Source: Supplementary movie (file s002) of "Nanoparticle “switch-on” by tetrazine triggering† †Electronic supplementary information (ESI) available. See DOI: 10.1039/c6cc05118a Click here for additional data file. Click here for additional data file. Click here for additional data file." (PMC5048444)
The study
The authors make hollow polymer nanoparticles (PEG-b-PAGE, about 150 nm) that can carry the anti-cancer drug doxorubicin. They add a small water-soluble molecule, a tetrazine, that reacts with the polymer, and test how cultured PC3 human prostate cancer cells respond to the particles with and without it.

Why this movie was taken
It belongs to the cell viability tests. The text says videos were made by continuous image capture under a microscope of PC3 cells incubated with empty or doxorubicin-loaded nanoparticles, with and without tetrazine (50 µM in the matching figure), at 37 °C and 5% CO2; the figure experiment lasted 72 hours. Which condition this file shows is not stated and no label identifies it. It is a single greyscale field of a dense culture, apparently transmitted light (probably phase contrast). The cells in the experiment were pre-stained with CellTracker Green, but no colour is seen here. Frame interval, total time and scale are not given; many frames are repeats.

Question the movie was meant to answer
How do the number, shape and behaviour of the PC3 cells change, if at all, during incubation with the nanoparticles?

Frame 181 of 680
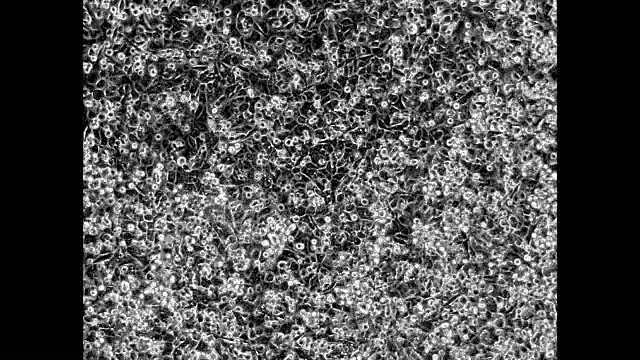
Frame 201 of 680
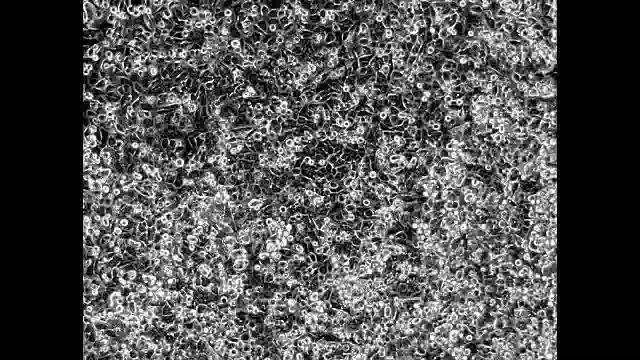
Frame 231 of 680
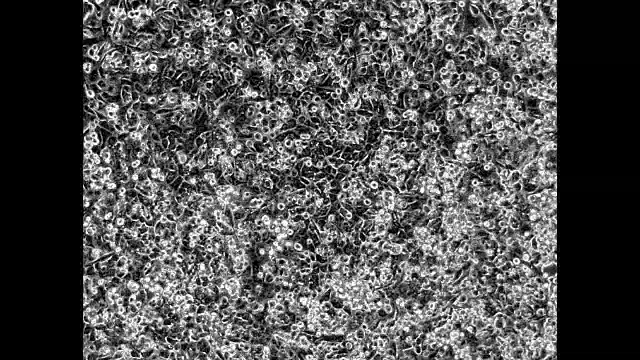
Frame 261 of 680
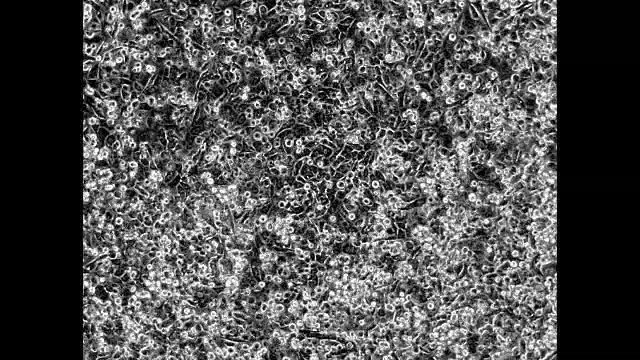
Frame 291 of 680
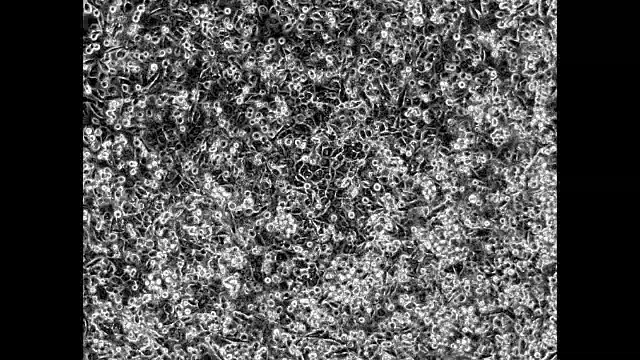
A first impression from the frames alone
The attached sheet loses spreading patch by patch, with a late, rapid collapse of the central cobblestone. Seen: polygonal cells with shared borders fill the upper left and middle early on. The upper-left polygons give way to slender and then ring-shaped cells, while the central patch persists to about frame 291 and becomes small, closely set outlines by about 345. Known: an evenly distributed drug would be expected to act over the whole field, although cells respond at different times. Inference: the staggered order suggests local control, such as crowding by neighbouring piled cells, local medium depletion or uneven particle settling. The last patch may fail cooperatively once its supporting contacts are lost. A focus change is less likely because sharp round cells remain in the same area, but it is not excluded.

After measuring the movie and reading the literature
Cell sheet fades unevenly; no final central collapse
In one movie of a crowded dish of prostate cancer cells, the flat sheet breaks up earlier at the upper left than in the centre, where it thins and partly recovers before fading, and its timing shows no consistent link to local crowding.

Two tests limit what follows. No z-stack exists, so a sheet hidden beneath rounded cells cannot be excluded. And a classifier trained only on early frames shows no upper-left loss (56/69 tiles retained at 299-349), because it reads late rings as sheet.

Early on, flat polygonal PC3 cells with shared borders fill the upper left and centre, between mounds of rounded cells. The file holds 68 distinct images, probably hourly (ESI).

The reader's order is visible in this one movie. Upper-left polygons turn into slender cells and rings through about frames 169-279, while a central network remains at 239-297. With late rings included in training, 20/28 central but 8/44 upper-left starting tiles are still sheet-like at 299-349, and other late label sets keep that order. The tiles overlap and the central patch was chosen by eye.

The centre does decline at 291-349, but does not collapse for good. Its score goes from 0.48 to 0.23, then back to 0.43 before ending at 0.12. The drop is half that of an artificial collapse, yet among the larger of 61 steps. Central outlines do become smaller, from 79 px to 74 and later 65, mostly after frame 349. Joined outlines remain at 359-459. Around 299-319 the whole field shows lower hour-to-hour correlation and one-pixel jumps, without blur.

Local control is not supported. Among 385 tiles, earlier loss is weakly linked to mound density (rho -0.20), but last-loss timing reverses sign, retention at 179-349 shows no link, and s003 has a similar link. Neighbouring tiles do not share first-loss times, though later retention agrees modestly (r 0.16-0.26). Cooperative contact loss, depletion and particle settling were not tested.

In s003, cells become spindle-shaped and stay spread; 0 of 1 other movie repeats ring conversion. Its condition is also unstated.

The paper shows end points only. Fig. S10 gives dense cells at 72 h with empty or 1 µM particles, dim at 6 µM and sparse at 18 µM, all with tetrazine; Fig. 4 gives viability. The movie's crowded end does not clearly match any one panel. Rounding after adhesion loss is known (PMC10165398).

The simplest reading is uneven, gradual rounding and piling in a crowded, stressed or treated culture. Drug action, death and mechanism are inference.

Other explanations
1. Local control by crowding, depletion or settling, about 12%. Test run: first-loss time versus mound density (385 start tiles, rho -0.20, shift p 0.017) and distance to mounds (0.18, p 0.053). Against: one of ten uncorrected tests; last-loss time reverses sign (distance -0.26, p 0.033); retention 179-349 shows none (-0.08, 0.00). s003 has a similar link (first-loss -0.21, p 0.15; retention -0.29, p 0.04), so it is not specific to s002, though a weak general density effect is not excluded. Medium and particles cannot be tested.

2. Cooperative failure of the last patch, about 6%. For: central dip at 291-349, 4th-6th of 61 steps. Against: half the size of an artificial step, then recovery; lower correlation shared by the whole field. Contact loss was not tested.

3. Optical cover or focus hiding a sheet still present, about 22% as main cause. For: early-only classifier sees no loss; dark tenth percentile rises 10 to 34; haze between sharp rings; partial recovery of central score; s003 has blurred blocks at 169 and 519 (high-frequency contrast 44.9 to 34.9). Against: no such blur in s002 at 279-349. A z-stack is needed and does not exist.

4. Compression, about 5%: blocky at frame 101, low at 289-349 (ratio 1.05-1.14).

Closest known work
Nearest opened: PMC10165398, Dynamics of cell rounding during detachment (passages): loss of adhesion drives interphase cells to round. Same kind of shape change; single HeLa cells, Accutase, 15 min. Left over as new: only the order of patches in one crowded PC3 field, without a mechanism.
PMC5048444 (source, opened): same experiment, end points only.
PMC9789138 (opened, passages): overconfluent cultures detach more slowly under enzyme (16-17 versus 10-11 min); between cultures, not patches.
PMC3395329 (opened, passages): PC3 doxorubicin IC50 about 0.9 µM at 72 h; no spatial timing in passages read.
PMC8590049 (not opened, abstract opening): stressed cells protect neighbours by FGF2; not tested here.
PMC4578671 (not opened, abstract opening): method for spatial effects on state transitions.

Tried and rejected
Ring template: marked polygons and missed bright rings; not used. Convex-outline area: at most about 3% of area; too fragmentary. My earlier statement that outlines do not shrink used whole-field data and was wrong for the centre. My earlier use of 520-530 as the true fall is weakened: post hoc and next to the training boundary, though it survives other label sets. Early drops at frames 60-90 also follow the end of the positive training frames (k1-5), so the 10 h median first-loss time is not trusted. Early-only training cannot separate late rings from sheet. Tile times are noisy, so lack of neighbour agreement is weak evidence. P values are uncorrected. Searches found no direct match.

